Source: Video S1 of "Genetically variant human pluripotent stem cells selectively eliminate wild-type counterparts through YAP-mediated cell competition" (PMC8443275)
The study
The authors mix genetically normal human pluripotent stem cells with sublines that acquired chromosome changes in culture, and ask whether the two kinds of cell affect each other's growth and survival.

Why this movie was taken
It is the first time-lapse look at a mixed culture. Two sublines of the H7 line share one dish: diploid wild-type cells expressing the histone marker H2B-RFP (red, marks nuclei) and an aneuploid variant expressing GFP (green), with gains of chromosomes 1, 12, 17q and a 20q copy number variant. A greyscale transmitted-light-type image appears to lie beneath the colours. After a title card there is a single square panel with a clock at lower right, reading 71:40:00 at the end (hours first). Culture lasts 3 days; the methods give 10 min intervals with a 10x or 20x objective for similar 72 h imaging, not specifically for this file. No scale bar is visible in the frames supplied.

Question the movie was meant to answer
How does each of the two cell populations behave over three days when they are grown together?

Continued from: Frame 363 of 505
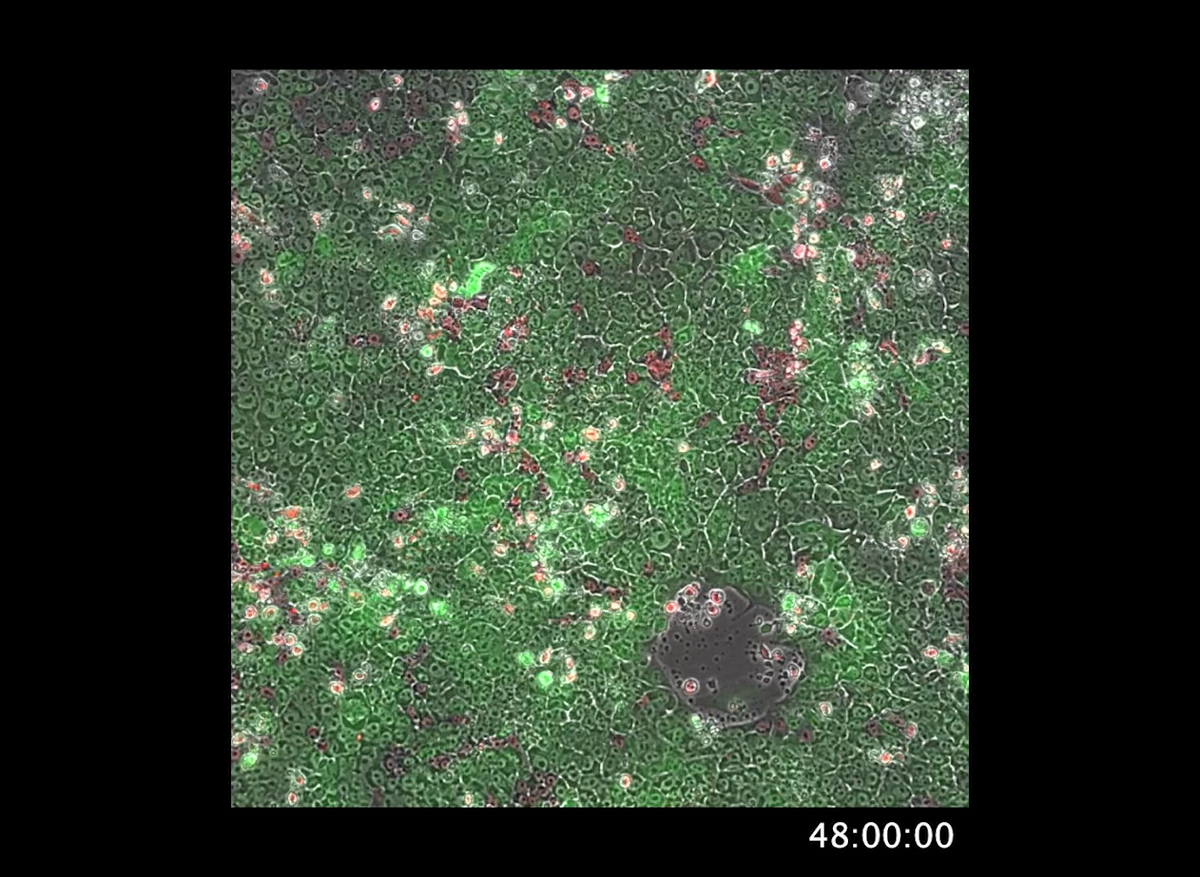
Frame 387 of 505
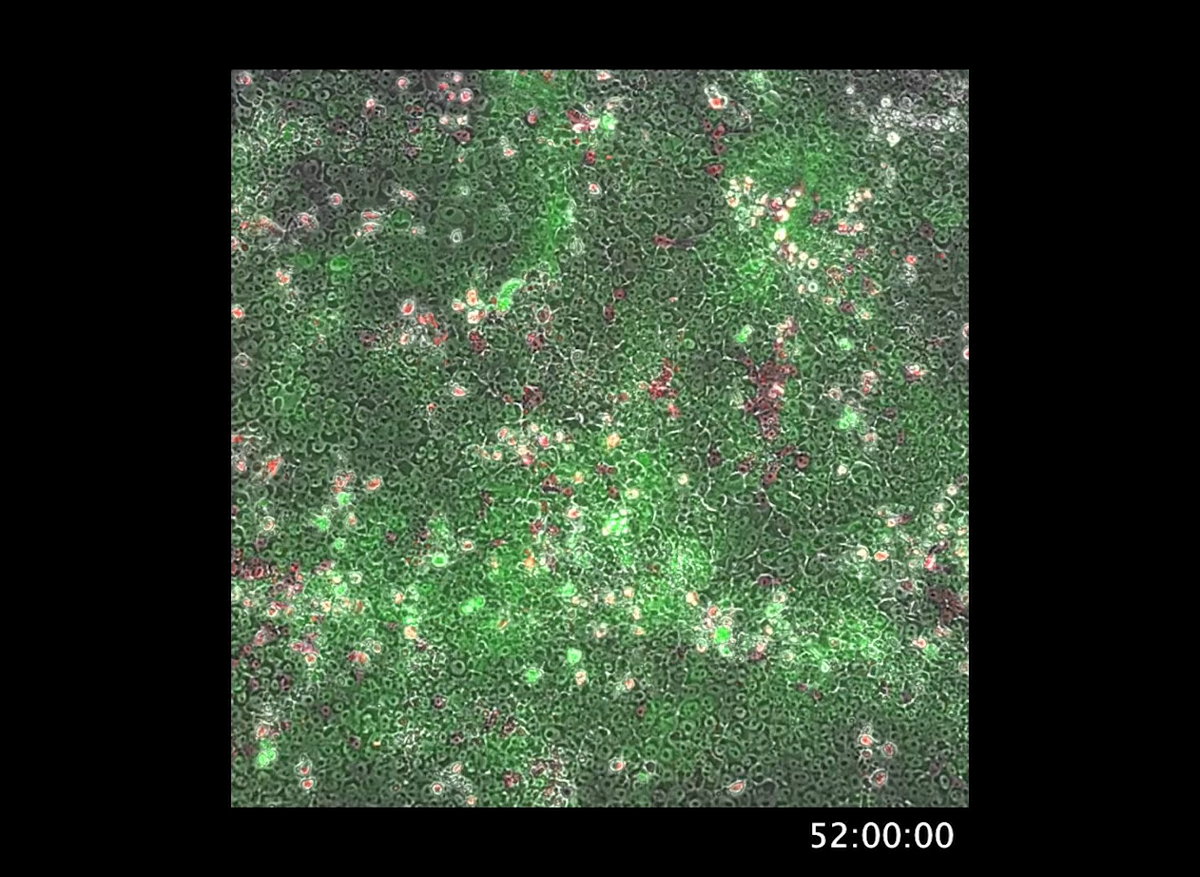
The wild-type population begins its net fall as the variant-dominated sheet seals the last large gap and encloses it. Interphase wild-type nuclei hold near 150 to about 50:00, then drop to roughly 115 to 120 by 52:00. Some strings and knots in the lower left thin out while variants above them thicken into bright-outlined patches, so part of the drop may be cells covered rather than killed. In the upper right, however, spread wild-type cells round up and give way to bright spheres with condensed H2B-RFP, more consistent with new deaths. The right-hand patch and several small knots retain interphase nuclei. The timing, at confluence, fits a cell type that tolerates crowding poorly, though this movie does not measure pressure.

Closure takes about four hours. The gap is only about 3% of the field, so growth throughout the sheet could supply the area, but division at the margin alone could not: cells must move or spread inward. The margin is smoothest around 50:00, which still fits a contractile edge. A GFP-positive cell already flattened inside the gap narrows to a spindle, rounds by 50:40 and ends among the corpses, so it is probably dying. Wild-type corpses inside the gap are gathered together as it shrinks, showing that such clusters can be swept into place.

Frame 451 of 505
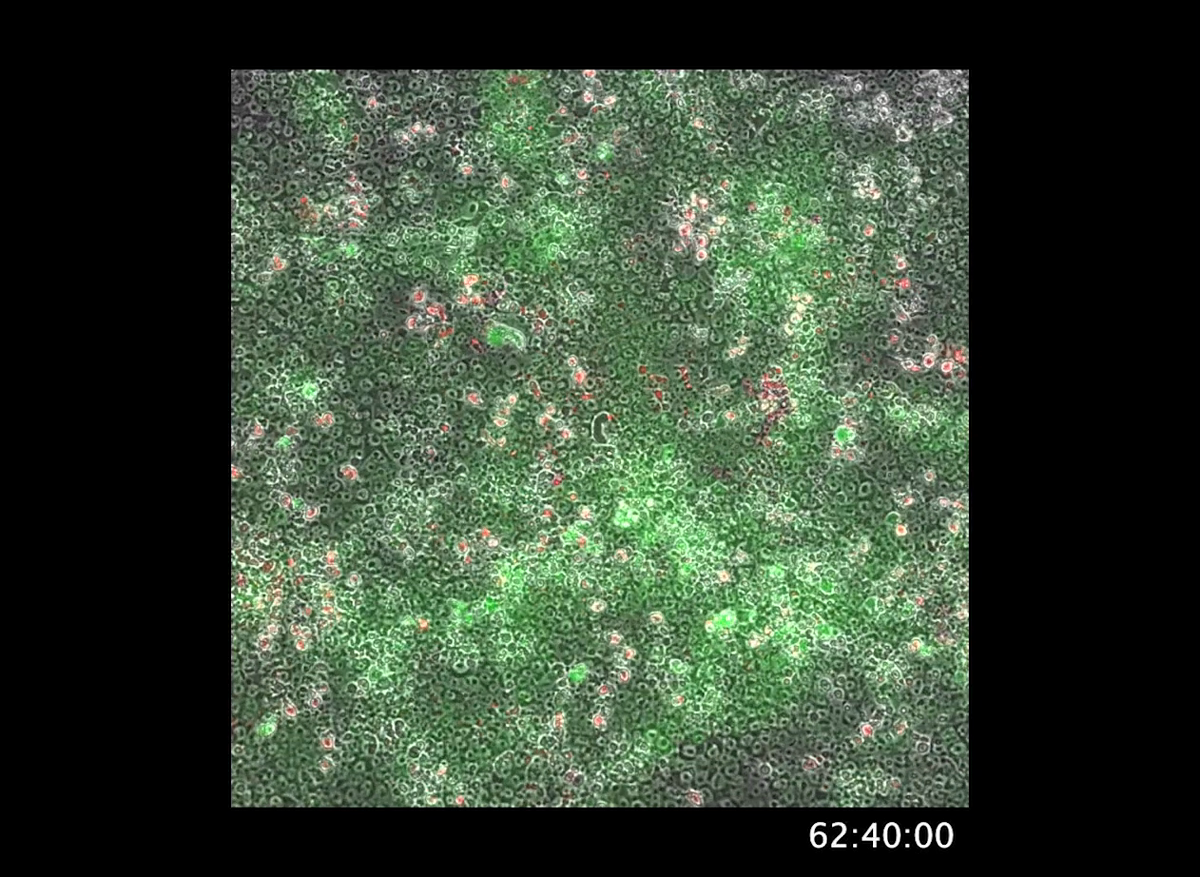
With no open substrate left, the enclosed wild-type population shrinks quickly to remnants while the variants spread over it and probably mound. Visible interphase-like wild-type nuclei fall from about 117 to 75, and some of those left are only specks. GFP cover stays near 90%, and between 55:30 and 62:40 the flat variant cobblestone gives way to patches of small cells with bright outlines and denser GFP, as expected where an epithelium thickens or crowded cells round up. Added variant cell number is plausible but cannot be read from this.

The tight cluster right of the old central strand dies almost in place: its nuclei round into bright bodies by 54:30 and become small, intense specks within the variant sheet by about 59:00. The right-hand patch, the most durable, loses its periphery first: scattered nuclei below it narrow into a tail by 55:30, a bright corpse appears in that tail at 57:20, and by 62:40 a small, speckled core with a short tail remains, plus a faint pair of nuclei below. Compression, death at the border with variants, or both could explain this, though some nuclei may be hidden.

Bright bodies hold near 160 despite these losses. They shift and regroup above the sheet, and some probably detach or fragment, so corpse counts may now understate cumulative death. Late crowding fits these losses, but cannot explain the earlier deaths beside open substrate.

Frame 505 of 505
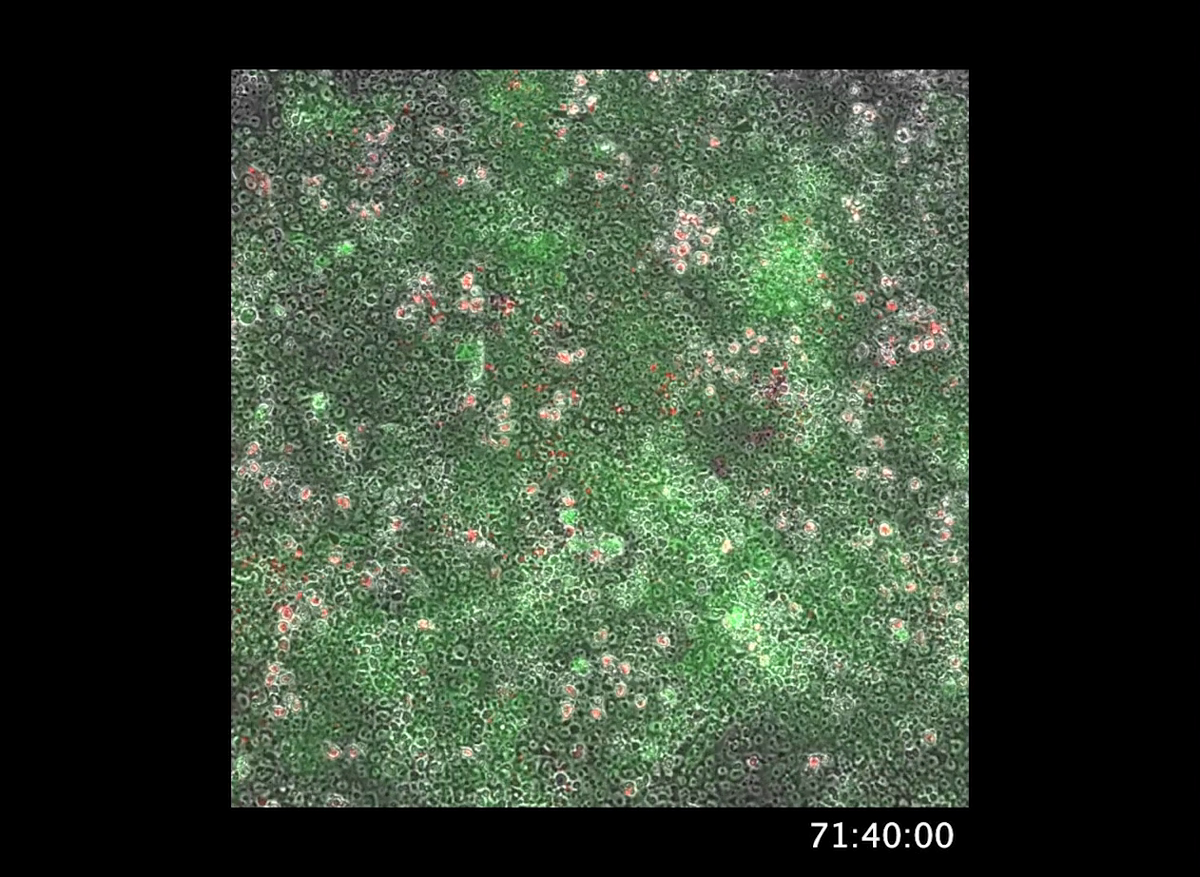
The variants now hold a crowded, nearly continuous sheet, and wild-type cells survive only as small remnants whose decline has slowed or stopped. Roughly 75 to 85 interphase-like H2B-RFP objects are visible throughout, but many are specks, so living wild-type cells are fewer. The right-hand core shrinks a little more. Its short tail separates by about 64:40 into a small group that stays below it, and the faint pair lower down persists to the end, so these cells endure for hours inside the variant sheet.

The dense variant patches keep changing: the lower ones become less sharply defined while one at the upper right strengthens, suggesting that cells still rearrange under crowding. A GFP-bright cluster near the right-hand patch vanishes between 64:10 and 65:40, probably by lysis or detachment, whereas many wild-type corpses persist for hours.

Over three days, variants expand despite some deaths. Wild-type cells at first replace their dead and even increase, then fall sharply once the sheet closes. That order makes crowding or enclosure a strong candidate for the main loss, and published work with these methods describes losers that tolerate compaction poorly (PMC9325404). Early deaths beside open substrate argue against it as the sole cause; contact, compression and intrinsic fragility remain unresolved here without wild-type cells grown alone at matched density.

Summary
Human pluripotent stem cells grow as adherent epithelial sheets, so survival and access to space both determine a subline's share of a culture. At 0:00, wild-type and variant cells are already intermixed in loose islands on open substrate, with about 110 interphase wild-type nuclei. By 10:40, several wild-type cells have become lingering spheres with condensed H2B-RFP, probably apoptotic, while most rounded variants that could be followed spread again. Wild-type cells also divide, and their number holds. Variant islands merge by 21:20 and form a cobblestone sheet by 32:00, confining wild-type nuclei to narrow strands; these nuclei shrink and corpses accumulate, yet their count still rises to about 150 by 42:40. The strands break into knots by 48:00, and the sheet seals the last large gap by about 52:00. The net wild-type fall starts then: about 150 nuclei at 50:00, 117 at 52:00 and 75 at 62:40. Variants probably mound over the remnants. Some variants die too, so their advantage, possibly helped by BCL-XL, is relative. By 71:40, variants dominate, with small groups of interphase wild-type nuclei remaining.

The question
The movie answers this largely. Variants expand from about a fifth of the field to near-complete cover (0:00 to 52:00). Wild-type cells die from the first hours, but division outweighs death until about 45:00; they plateau, then fall by about half between 50:00 and 62:40, after the sheet closes. Mitotic plates between 10:40 and 42:40 exclude a complete division block. Counts are approximate: late nuclei may be hidden, specks inflate the final number, and corpses move or detach. The timing fits poor tolerance of crowding or enclosure; deaths beside open substrate by 10:40 show it is not the only cause. In the study's confrontation movies, wild-type sheets kept apart from other cells except at one border stay confluent for 76 h, so confluence alone need not destroy them, though densities there were not matched. This movie cannot separate contact, compression and intrinsic fragility.

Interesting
1. Variants may clear wild-type corpses. A tight wild-type cluster near the centre at 48:00 turns into bright bodies by 54:30 and then into small, intense H2B-RFP specks, mostly without the bright halo of a floating corpse, still there at 71:40. They may be engulfed chromatin; confidence is low to moderate. Confocal stacks with a variant membrane marker and LAMP1 would distinguish engulfment from trapped debris.

2. Wild-type strands narrow and break into tight knots between 32:00 and 48:00, just before numbers fall. The change is clear, its cause is not: variants may compress them, or wild-type cells may adhere preferentially to each other. Laser cuts at the borders, E-cadherin imaging and ROCK or myosin inhibition would help, with monoculture controls because inhibition also affects survival.

3. GFP becomes patchy as the sheet crowds, with dense patches over small, bright-outlined cells at 54:30 to 71:40, some where wild-type knots had just been. Mounding is likely, but uneven GFP expression and focus could contribute, and cells weak in both markers are hard to assign. Confocal height maps, with live caspase reporting, would show whether those wild-type cells were covered, extruded or killed.

